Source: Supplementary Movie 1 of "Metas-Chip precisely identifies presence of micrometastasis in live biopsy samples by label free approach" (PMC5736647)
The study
The authors place single human umbilical vein endothelial cells (HUVECs) on gold microelectrodes, add breast cancer cell lines or patient biopsy material, and follow the cells by electrical recording and time-lapse microscopy.

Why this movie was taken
It is a basic view of a cluster of metastatic cancer cells together with HUVECs (vascular cells). It is a single panel of transmitted-light time-lapse imaging; no fluorescent marker is described, and the pinkish colour reports nothing specific. The source of the cancer cells is not stated for this movie; the paper's metastatic line is mainly MDA-MB-468 (breast), but this is unsure. No labels say which cell is which, and no electrodes are labelled. A time bar at the top, marked 0 to 5 hours, has a moving red line; the film runs from about 0.2 h to about 5 h. There is no scale bar and the frame interval is not given.

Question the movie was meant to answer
When metastatic cells and HUVECs are kept together for about five hours, do the positions, contacts or shapes of either cell type change, and if so how and when?

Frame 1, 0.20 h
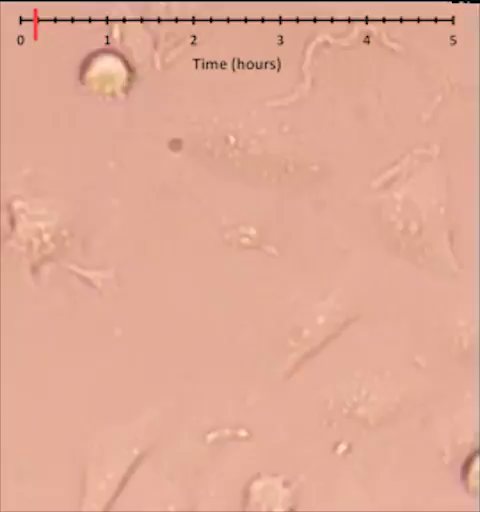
The culture pairs endothelial cells, which normally line vessels as a thin sheet, with metastatic cancer cells that in the body must get past that sheet to enter or leave the blood. HUVECs hold their place through integrin adhesions to the substrate and VE-cadherin junctions with neighbours, while actomyosin sets their spread shape. In other work, tumour cells loosen these junctions through secreted factors and contact, and endothelial cells retract or move aside; this film tests whether either partner shifts, touches or changes shape over five hours.

At this point the endothelium is not a closed monolayer. Several cells lie so flat that they barely refract light, showing mainly as granules around the cell centre and thin ridged or folded edges; these are probably HUVECs, well adhered. A thicker, rough-surfaced group at the left, with a forked process nearby, could be the cancer cluster, though it might equally be a contracted endothelial cell. The few round, highly refractile cells are weakly attached, newly settled, dividing or dying, and one frame cannot say which. Between the flat cells, the centre looks largely bare, although a very thin lamella could go unseen without a label. This spacing and spreading is the baseline for judging any retraction or migration.

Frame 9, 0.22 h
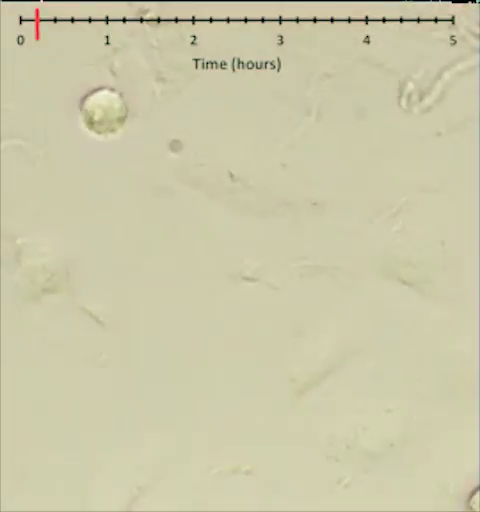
The cells have held their arrangement over this roughly one-minute interval. The round cell, the flat probable HUVECs and the rough-surfaced group all shifted together by nearly one round-cell diameter, keeping about the same spacing. Crawling endothelial or tumour cells usually cover only tens of micrometres an hour, so this is stage or dish movement, which also explains the loss of the round cell at the lower edge.

The flat cells' granules and folds lose contrast through refocusing, so their fading is not evidence of retraction or thinning. The upper round cell now shows a fuller outline, consistent with a near-spherical, barely spread cell whose cortical tension still outweighs adhesion. The left-hand group fades much like the flat cells, which weakens my earlier reading of it as a thick cancer cluster.

A looped strand newly visible near the upper flat cells could be a folded cell edge or floating material. It was not seen growing, so I would not call it a protrusion.

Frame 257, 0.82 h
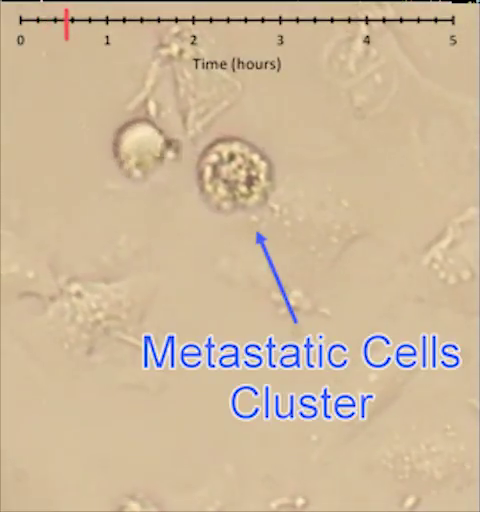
A cancer cluster has settled out of suspension onto the endothelium. On the frame's clock (0.53 h here, used instead of the label), a blur passes beside the round cell at about 0.40 h, two rounded bodies hang out of focus over the flat cells at 0.41 h, and less than a minute later a compact, lumpy body labelled as metastatic cells lies in focus over one end of the flat, granular cell labelled HUVEC. A second blurred body is still out of focus lower down. The cluster therefore sank or was carried here as a preformed ball; it did not crawl in or grow in place. Its lumpy interior and smooth outline suggest cells held tightly by cell–cell adhesion and cortical tension, probably without substrate adhesions yet. Overlap in projection does not prove adhesion to the HUVEC.

The HUVEC's visible granules remain spread beyond the cluster, with no clear retraction. Its fainter margin could be focus.

The neighbouring round cell pushes out bleb-like bulges again and again, before and after the cluster lands, probably where pressure lifts membrane from the actomyosin cortex. Its later side knob partly coincides with a fixed optical spot, so that one is uncertain.

The labels correct my earlier suggestion: the left-hand group is probably a spread adherent cell, not this cluster.

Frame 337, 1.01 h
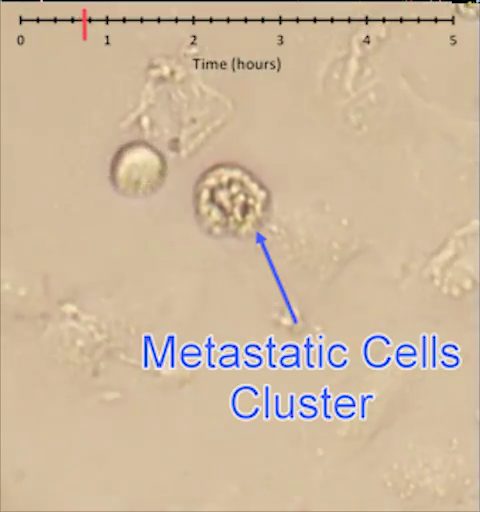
The cancer cluster is resting against the HUVEC without pushing it back or spreading over it. Over about 12 minutes on the frame's clock (0.53 to 0.74 h), almost everything drifted the same way, so this is mostly stage or dish movement. The cluster keeps its overlap with the HUVEC's nearest granules. Its lumpy interior rearranges slightly inside a compact outline, perhaps from small shape changes or slow turning, though focus contributes. Cohesion and cortical tension probably still outweigh spreading.

The neighbouring round cell is the active one. It became irregular with several bulges, then bulged on its lower side, smoothed, bulged there again and ended round, each change within about two minutes. Such reversal fits bleb cycles: membrane lifts under pressure, then actin and myosin rebuild beneath and pull it in. Weak adhesion, division or early death could all cause this; its identity remains unknown.

The cell has drifted clear of the fixed spot, so its earlier side knob was at least partly that artefact.

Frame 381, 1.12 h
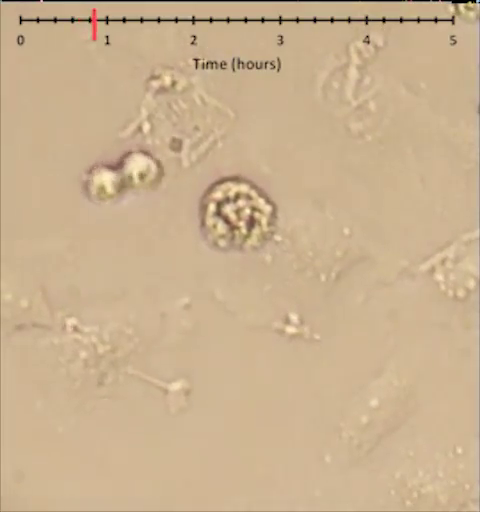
The round cell beside the cluster is dividing. Over about seven minutes on the frame's clock (0.74 to 0.85 h), it stayed round at first, then lengthened with small bulges at both ends, pinched in the middle and became two nearly equal lobes. Most of this took about three to four minutes. Underneath, the spindle is probably separating the chromosomes while RhoA drives an actomyosin ring to tighten at the equator; blebs at the poles could release pressure as it does. The lobes still touch, so final separation is not shown.

This favours mitotic rounding over my earlier alternatives of weak attachment or early death, which would rarely give two smooth, equal halves. Whether it is a HUVEC or a cancer cell remains unknown.

The cluster stays compact and moves with the general drift, still overlapping the HUVEC's nearest granules, so neither has visibly responded. A faint curved edge below them may be a thin lamella, so the centre may be less bare than I first thought.

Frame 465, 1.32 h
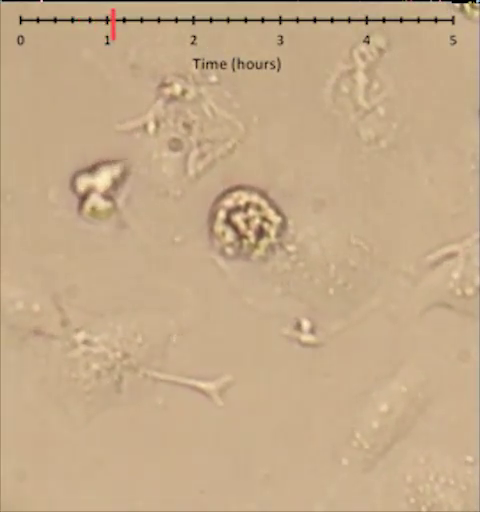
The daughters of the divided cell are leaving mitosis and starting to regain shape and adhesion. Over about 13 minutes on the frame's clock (0.85 to 1.07 h), they first stayed as two round lobes, then the one nearer the cluster roughened with bulges. In the last few minutes the pair pressed closer and swung round; that daughter became wedge-shaped, and a thin strand appeared beside the pair. Falling Cdk1 activity probably lets integrin adhesions re-form and cortical tension relax, though the strand could be a retraction fibre. The pair also moved away from the cluster by roughly half its width, beyond the shared drift. Final separation remains unproven.

The spread cell at the lower left lengthened its process, whose blunt tip narrowed, advanced and forked, probably through actin-driven protrusion.

The cluster stays compact over the HUVEC. Curved edges now clearer below it support a thin lamella there, but improved focus could explain them; no retraction is evident.

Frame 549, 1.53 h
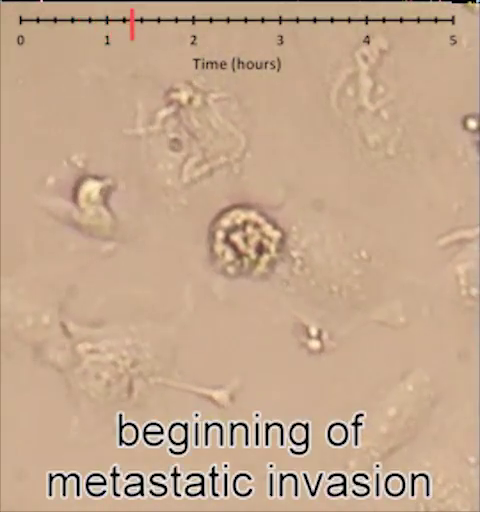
The cancer cluster is barely changing, although the authors' caption marks "beginning of metastatic invasion" from about 1.15 h on the frame's clock. By 1.29 h it has slid slightly past the HUVEC's granules, by perhaps a fifth of its width beyond the shared drift. It remains compact, with no visible protrusion, spreading or break in the endothelium. Invasion in other systems can start with weak, shifting contacts, but this displacement alone could be passive rolling.

The dividing pair is further along. One daughter flattens midway through the interval, and a thin sheet extends to either side of it, probably as Rac- and Arp2/3-driven actin pushes the edge out and integrins anchor it. Its partner is still thick and curved, so the two are re-spreading unevenly. This favours re-adhesion over simple retraction fibres.

The lower-left cell's process has stopped lengthening: its fork collapses into a blunt tip, then partly reopens, as expected when protrusion and retraction nearly balance. Short-lived edges below the cluster suggest ruffling, though focus contributes.

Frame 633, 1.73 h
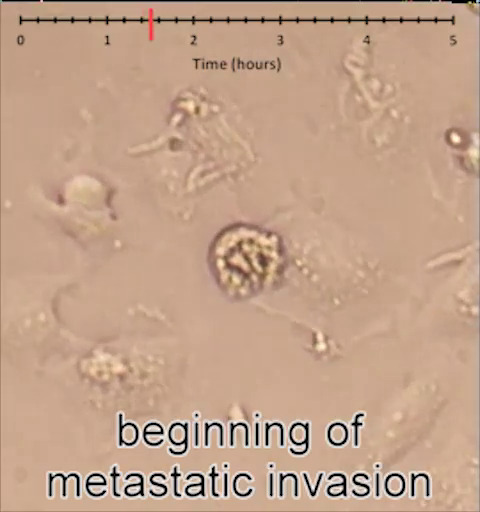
The spread cell at the lower left has given up its long process. Over about 13 minutes on the frame's clock (1.29 to 1.50 h), the shaft disappears within roughly two minutes, leaving the tip almost in place. The shaft probably thinned, broke or flattened while the tip stayed anchored. The cell's granules gather and shift the opposite way, and a curved edge enlarges on the side toward the dividing pair. This suggests that contraction emptied one protrusion while actin pushed out another, as when a cell switches polarity.

The dividing pair keeps spreading: its thick, curved lobe first rounds into a dome, then broadens and loses refractility in the last few minutes, as adhesions let cortical tension flatten it.

The cluster slides past the HUVEC by perhaps another sixth of its width but stays compact, and the gap to the HUVEC's granules does not narrow. A thin strand now runs from beneath it to a small refractile body. It began as a short fold near that body, so it could be a HUVEC edge ruffle as easily as a cancer-cell protrusion. Invasion is still not demonstrated.

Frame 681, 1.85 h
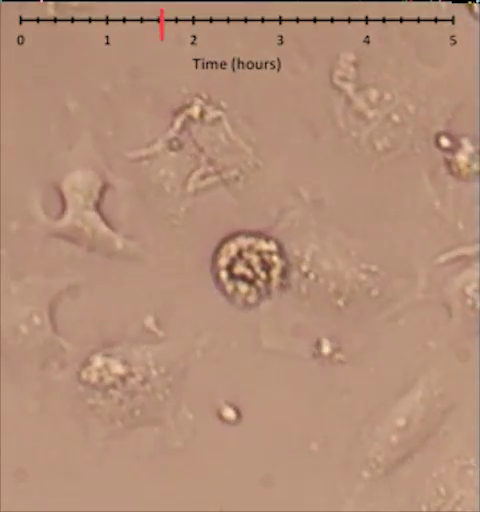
The endothelium-side cells keep remodelling, while the cancer cluster only shares the drift. Over about eight minutes on the frame's clock (1.50 to 1.63 h), the tip left behind by the lower-left cell stays tapered at first, then shortens to an oval and nearly rounds within the last two to three minutes. Its anchorage probably let go, so cortical tension could round a membrane-bound fragment. This favours the shaft having broken, though a very thin tether could remain.

The dividing pair becomes a narrow-waisted body with curved, concave sides, and its lower part extends toward the cluster. Adhesions at the corners probably hold while actomyosin tension draws in the edges between them.

The strand from beneath the cluster fades by mid-interval, and a faint sheet edge appears there at the end. It was therefore more likely a HUVEC ruffle or fold than a cancer-cell protrusion. The cluster stays compact, without visible spreading or a break in the HUVEC.

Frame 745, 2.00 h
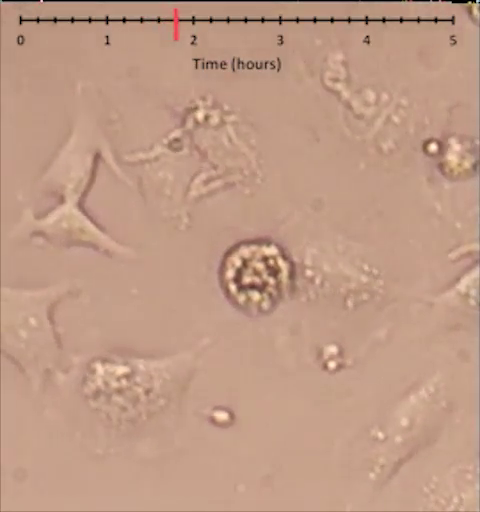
The daughters of the divided cell are spreading into two separate cell bodies. Over about 10 minutes on the frame's clock (1.63 to 1.80 h), the daughter farther from the cluster loses its dome, mostly past the midpoint, and flattens into a triangular sheet whose faint apex was already there. The lamella probably anchored first, and the cell body then settled into it as cortical tension fell. The second daughter tapers into pointed ends, and the waist narrows as the two pull apart. A thin bridge remains, so abscission is still unproven.

The lower-left cell loses the small fold at its margin, then shows a concave edge drawn to a point toward the cluster. This suggests tension between adhesions, though sharper focus may reveal a process that already existed. Its detached tip tapers again on one side, so the rounding was not final; it may still be anchored or tethered.

The cluster, compact and still overlapping the HUVEC, moves mostly with the drift but gains up to about a tenth of its width toward the HUVEC's granules, having earlier slid past them without closing the gap. Rolling could do this, and no invasion is visible. The sheet edge beneath it has faded.

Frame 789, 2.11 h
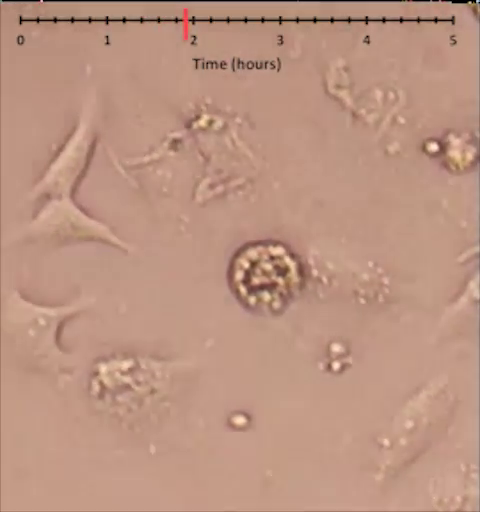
The two daughters are now shaping themselves as separate adherent cells. Over about seven minutes on the frame's clock (1.80 to 1.91 h), the one farther from the cluster gradually narrows from a triangular sheet into a tapered, ridged spindle. The nearer one becomes a smoother triangle with a drawn-out arm. Actomyosin is probably pulling membrane taut between a few surviving adhesions. They still meet at their bases, so abscission remains unproven.

The lower-left cell's detached tip loses its taper and, in the second half, rounds up and shifts farther from that cell by about half its length. This favours a failing anchor and makes a tether unlikely. The cell's pointed edge fades in the last minute or so; retraction is possible, but nearby flat margins also lose contrast, so focus contributes. The cell beside it, farther left, extends its arm slightly and gains a concave upper edge.

The cluster stays compact and keeps its spacing from the HUVEC's granules. No invasion or endothelial retraction is evident.

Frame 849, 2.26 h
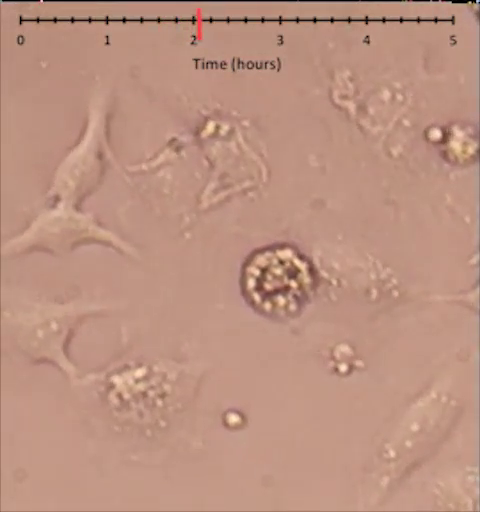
The endothelium-side cells are drawing into tapered shapes over about nine minutes on the frame's clock (1.91 to 2.06 h), while the cancer cluster, still compact over the HUVEC, gains roughly a tenth of its width on its neighbours in the direction of the HUVEC's centre. The daughter nearer the cluster gains a concave underside between two long arms, and the other thickens around its centre, as expected when contraction pulls membrane between anchored tips. A small dark spot appears at their narrow junction in the second half; it could be a midbody, but without a label abscission stays unproven.

The far-left cell's lower arm reaches the granular lower-left cell, possibly a new contact. That cell's pointed edge is visible again, so its earlier fading was mostly focus. Its detached tip briefly stretches into a spindle, re-rounds and ends about one diameter closer to it, so I ruled out a tether too firmly; a motile fragment is also possible.

Beyond the HUVEC, a neighbour at the field edge quickly swaps a broad margin for a slender process pointing toward it. No invasion or retraction beneath the cluster is evident.

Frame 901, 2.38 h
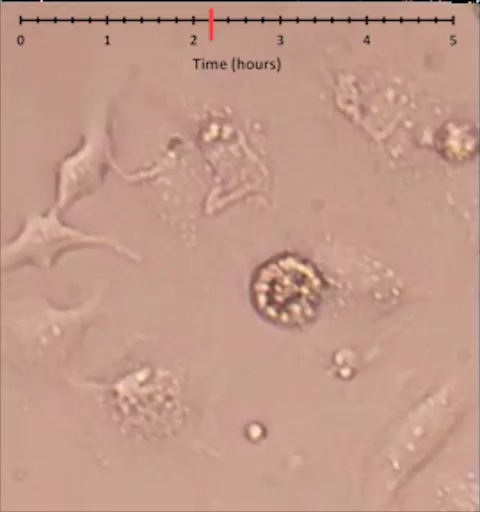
The cancer cluster is now closing on the HUVEC's centre while the daughter cells pull apart. Over about eight minutes on the frame's clock (2.06 to 2.20 h), the cluster moves by a little more than a tenth of its width relative to the neighbouring cells, and the gap between its centre and the HUVEC's granules narrows by nearly as much, faster than over the preceding half hour. It stays compact and shows no protrusion, so rolling or transport by the HUVEC beneath it is as likely as crawling; invasion is still not evident. Short-lived sheet edges beside it suggest HUVEC ruffling, and a small dark point persists facing the granules, which could be a contact.

The daughters' junction narrows to a thin link by mid-interval as the farther daughter becomes a compact spindle and the nearer one develops concave sides between pointed arms. Contraction probably draws each body toward its own adhesions. The dark spot at the junction is lost, so it offers little support for a midbody, and abscission remains unproven.

The far-left cell's arm disappears past the midpoint, leaving a thin strand on the granular cell. My possible contact was therefore brief at most, or is now a stretched remnant. The detached tip moves back away by about half a diameter, making a firm tether less likely. The edge neighbour's process toward the HUVEC also vanishes by mid-interval, probably through retraction.

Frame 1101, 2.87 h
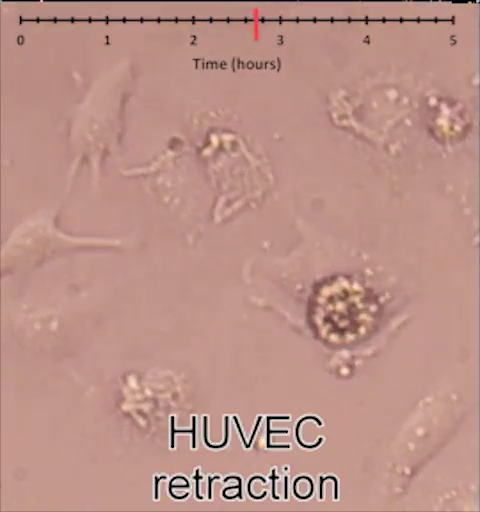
The HUVEC now appears to be contracting around the cancer cluster, which closes on its centre faster than before. Over about 31 minutes on the frame's clock (2.20 to 2.72 h), the cluster moves steadily by 0.7 to 0.8 of its width toward the HUVEC's granular centre, while those granules and the nearby cells barely shift. Behind it, a faint edge appears by about 2.4 h and moves inward, and by the end a concave margin is drawn to points, matching the authors' caption "HUVEC retraction".

RhoA-driven actomyosin is probably pulling membrane taut between surviving adhesions. Because the cluster stays compact, without visible protrusions, it may be carried inward by flow of the HUVEC's cortex or sheet rather than crawling, although rolling would look the same; invasion is still not shown. Contact could trigger the contraction, but one pair cannot prove cause. My "largely bare" centre probably held an unseen HUVEC lamella, now thickened enough to see.

The daughters separate further: the farther one broadens, leaving two short trailing prongs, probably retraction fibres, and at most a hair-thin bridge. The lower-left cell loses its strand to its neighbour late in the interval.

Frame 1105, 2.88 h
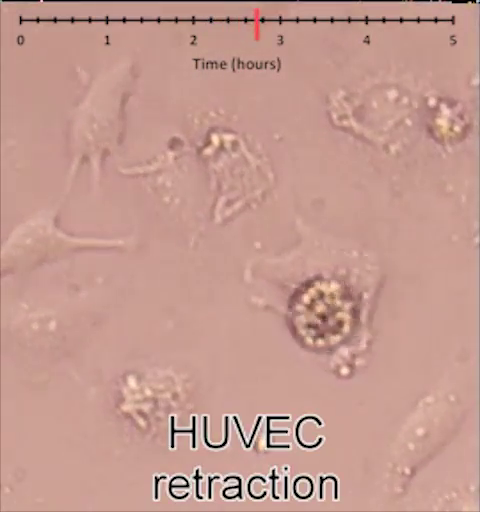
The HUVEC has lost its hold on the side facing away from the divided pair, and its sheet has recoiled inward. Within about a minute on the frame's clock, the oblique arm there is replaced by a steeper, ridged margin roughly half a cluster-width closer in. The upper tip, the corners facing the divided pair and the small refractile body at the lower point stay put, and so do neighbouring cells, so this is not stage drift. One adhesion site probably failed under actomyosin tension, letting stretched membrane snap back much faster than a lamella crawls.

The cancer cluster shifts by about a quarter of its width away from the withdrawn arm, staying compact with no protrusions. This supports passive carriage by the contracting sheet, although rolling is possible. Retraction is clearer now; invasion is still not shown.

The strand between the daughter cells now looks continuous, so the bridge probably persists, although sharper focus may be what reveals it.

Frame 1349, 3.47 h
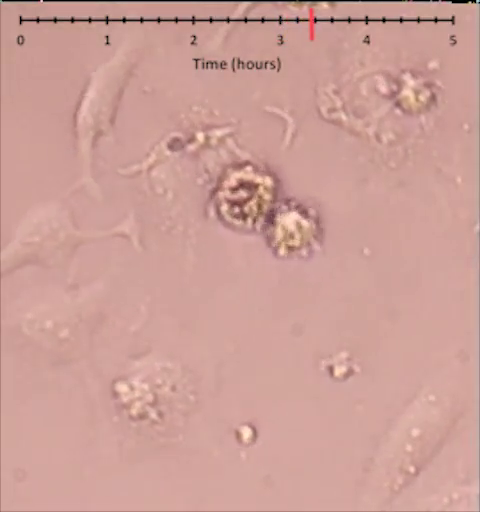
The HUVEC has lost nearly all its hold on the substrate and pulled into a ball with the cancer cluster still attached. About two minutes after the last view (2.73 h on the frame's clock), its sheet, still spread between corners at 2.75 h, is gone within a minute: by 2.77 h the HUVEC is a granular cap on one side of the cluster, and the pair has jumped by about half a cluster-width. By 2.80 h cap and cluster form one ball, briefly trailing a thin fibre toward the former upper tip. From 2.83 to 2.86 h the ball opens into two touching round bodies, which swing onto the edge of the ridged flat cell and stay there to 3.36 h.

The remaining integrin adhesions probably failed in a cascade under actomyosin tension, since lamellae do not crawl this fast. The small refractile body stays at the lower point, perhaps HUVEC membrane at a failed anchor. The smaller body blebs from the start, as an unanchored, contracted HUVEC would; the larger, with mottled interior, is probably the cluster. Identity cannot be followed through the merged ball, so this is tentative. Joint travel supports real adhesion between them. This is detachment of one endothelial cell, not demonstrated invasion through it.

The nearer daughter's arm flares into a forked tip, and the farther one's prongs become a single tail. Beyond them, a round cell moves over the margin of the ring-shaped flat cell, which stays spread.

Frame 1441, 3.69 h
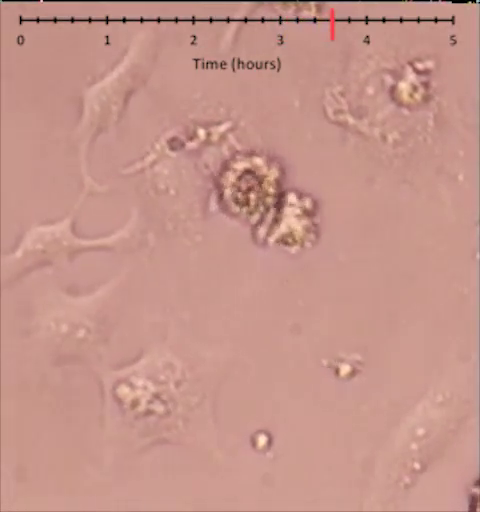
The rounded pair by the ridged cell is not recovering its spread shape; its smaller member is blebbing vigorously instead. Over about 14 minutes on the frame's clock (3.36 to 3.60 h), that body goes from round to angular, back to round, then angular again, each within a few minutes, while its larger partner keeps its shape and internal pattern. In the last two minutes or so the larger one shifts and its pattern changes, and ridged folds appear between them.

Myosin pressure probably lifts membrane off a cortex that lacks substrate adhesions, and the folds may be membrane pressed or stretched at a tightening contact. Repeated blebbing fits a detached, contracted HUVEC, but also early death; my assignment of the two bodies remains tentative. No entry or re-spreading is visible.

The nearer daughter loses its forked tip and narrows around concave edges, so its arm is being pulled taut again, while a thin link to the farther daughter's tail may persist. The granular cells below stay spread; their concave margins emerge gradually, mostly through focus. Rounding is thus confined to the cells in contact, though other causes remain possible.

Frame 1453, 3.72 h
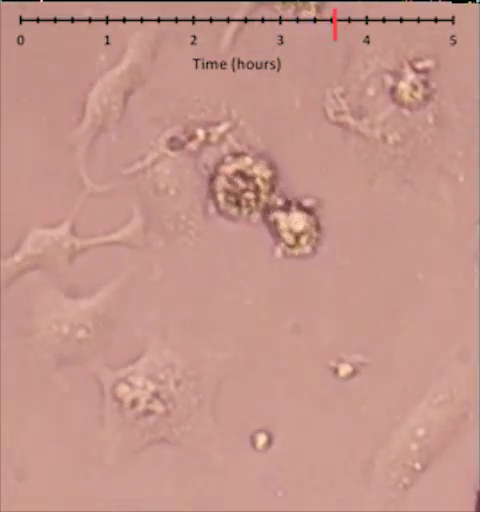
The rounded pair is loosening its grip as the smaller body, tentatively the detached HUVEC, keeps blebbing. Over about two minutes on the frame's clock (3.60 to 3.63 h), it first loses the ridged folds facing its partner, becoming squarer and knobbly, then compacts into a rounder body with a few small blebs. Myosin is probably pulling the large bulges back as actin rebuilds beneath them. The broad contact narrows to a short neck in the last step, and the two centres move apart by roughly a sixth of the larger body's width, so their adhesion probably now rests on a small patch or tether.

My idea of a tightening contact was wrong: the folds were probably short-lived blebs or ruffles. The larger body shifts slightly toward the ridged cell while its internal pattern changes, perhaps through turning or its own cortical activity. Neither body enters the other or re-spreads, and early death of the smaller one remains possible.

The surrounding flat cells hold their positions; their sharper edges are mainly focus.

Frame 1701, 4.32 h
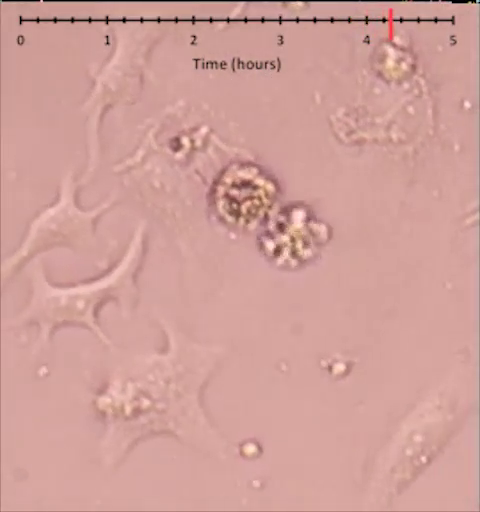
The smaller rounded body, tentatively the detached HUVEC, is now blebbing without settling. Over about 39 minutes on the frame's clock (3.63 to 4.28 h), coarse knobs come to cover most of its surface and keep changing places, with no smooth round state in between. Myosin pressure probably keeps tearing membrane from a weakened cortex. Such persistence makes early apoptosis after loss of anchorage (anoikis) more likely, but no breakup is visible.

The larger body, probably the cluster, stays round and in contact. The pair swings slightly, then the contact broadens again, so my narrow neck did not mark separation. Thin strands persist between the larger body and the ridged cell, perhaps adhesions or folds under tension. Neither body spreads or enters the other.

The spread cells remain alive and mobile. The nearer daughter's arm loses its forked tip at about 3.8 h and then shortens gradually, and the cell later points toward its sister. Below it, the far-left cell throws out a long arm between about 3.7 and 3.8 h, becomes many-armed and repeatedly appears to touch the granular cell, most clearly at about 4.1 h, before pulling free. The granular cell then draws into a star, as actomyosin pulls between adhesions. None of them rounds up.

